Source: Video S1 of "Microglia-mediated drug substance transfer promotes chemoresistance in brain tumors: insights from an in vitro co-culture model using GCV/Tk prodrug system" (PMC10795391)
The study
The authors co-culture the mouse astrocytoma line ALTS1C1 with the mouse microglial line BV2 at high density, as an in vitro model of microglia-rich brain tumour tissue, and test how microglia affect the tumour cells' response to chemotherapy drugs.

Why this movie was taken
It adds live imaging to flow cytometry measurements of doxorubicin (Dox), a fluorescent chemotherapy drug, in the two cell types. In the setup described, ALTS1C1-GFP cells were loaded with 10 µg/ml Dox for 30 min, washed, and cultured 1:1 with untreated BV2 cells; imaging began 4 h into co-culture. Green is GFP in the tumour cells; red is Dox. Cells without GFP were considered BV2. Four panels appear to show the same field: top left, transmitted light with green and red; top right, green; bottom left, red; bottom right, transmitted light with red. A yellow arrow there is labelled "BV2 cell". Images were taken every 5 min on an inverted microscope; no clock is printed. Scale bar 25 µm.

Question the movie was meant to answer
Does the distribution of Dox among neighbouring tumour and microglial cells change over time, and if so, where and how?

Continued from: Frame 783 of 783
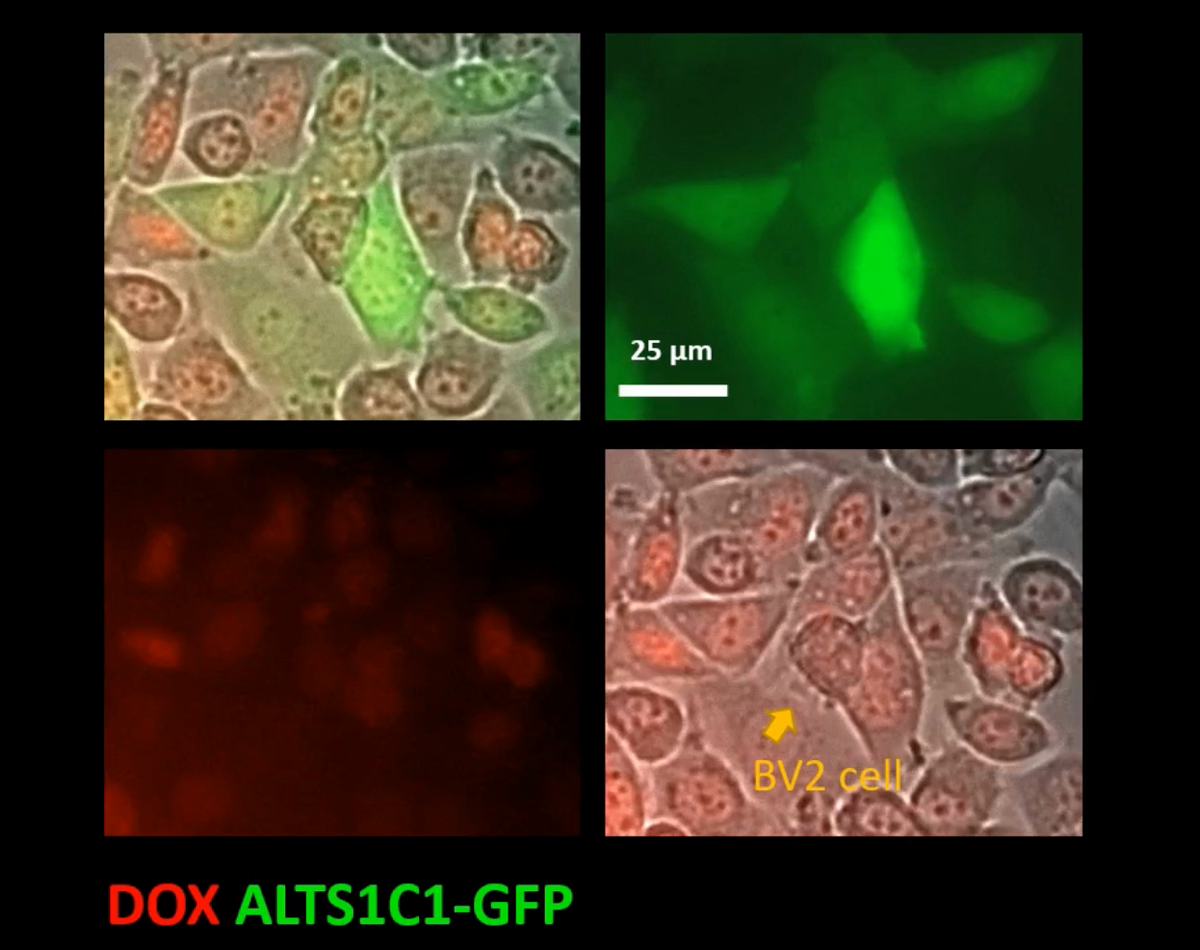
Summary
ALTS1C1 tumour cells carry Dox mainly in their nuclei, where it is known to bind DNA (PMC3445590). Drug that leaves a cell can enter neighbours, including BV2 microglia. The movie shows one sequence of 16 images, starting 4 h into co-culture and replayed with restarts near frames 193, 385, 587 and 781. If every 5 min acquisition is shown, it covers about 75 min.

From frame 1 to about 73 (about 35 min), the arrowed BV2 cell slides along the bright ALTS1C1 cell and rounds up, its rim passing a small Dox spot, while the tumour cell pulls its spindle into a teardrop and docks on a dimmer GFP neighbour. At frames 77 to 83 the focus changes in one step, which dims nuclei and haze together. By frame 121 the BV2 cell is compact and granular. By the end of the sequence (about frame 181; replayed at 363 and 561) it has a ruffled tip and a somewhat stronger Dox patch, and several initially faint cells show Dox. The bright tumour cell keeps its GFP, and no cell followed here clearly divides, lyses or is engulfed.

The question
Yes, modestly: Dox spreads into cells that began with little. Above the local haze, GFP-poor cells to the BV2 cell's lower left, beyond the bright tumour cell and at the right of the field roughly double, and the arrowed BV2 cell rises about 1.5-fold. The gains run gradually both before and after the focus change, and clearly GFP-positive nuclei do not share them. This fits slow uptake of released drug. The donors are not shown: the Dox-rich pair and the bright tumour cell's nucleus dim mainly in the focus step, not progressively. It is one field, the replays add no independent evidence, and cell rounding may inflate some gains. Strong Dox in GFP-poor cells at frame 1 suggests either transfer before filming or dim tumour cells. Contact and medium routes cannot be separated. An overlapping dim-GFP cell would hide small engulfed fragments in the BV2 cell.

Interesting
1. One member of the Dox-rich pair rounds and respreads three times in about 35 min (frames 77 to 181) while keeping its drug. This could be cycling cortical contractility, perhaps drug-related. I am confident of the rounding, not the cause. Test: count cycles with and without Dox, then inhibit ROCK or myosin II.

2. A small Dox spot outside any nucleus starts just above the BV2 cell, is passed by its rim within about 15 min, and then shifts about 8 µm down with it, staying visible to the end. It could be drug-bearing material captured by the BV2 cell, or a vesicle in the dim-GFP tumour cell, whose lower pole shifts down over the same place. The movement is fairly certain, the owner is not. Test: confocal imaging with a lysosome dye and separate membrane labels for each cell type.

3. GFP-poor cells differ: some hold strong Dox from frame 1, while others start weak and gain. They could be dim tumour cells and microglia respectively, or microglia at different stages of uptake. Confidence in the two patterns is good, in the identities low. Test: label BV2 positively, follow Dox per cell from the start of co-culture, and compare contact culture with a porous-membrane insert.

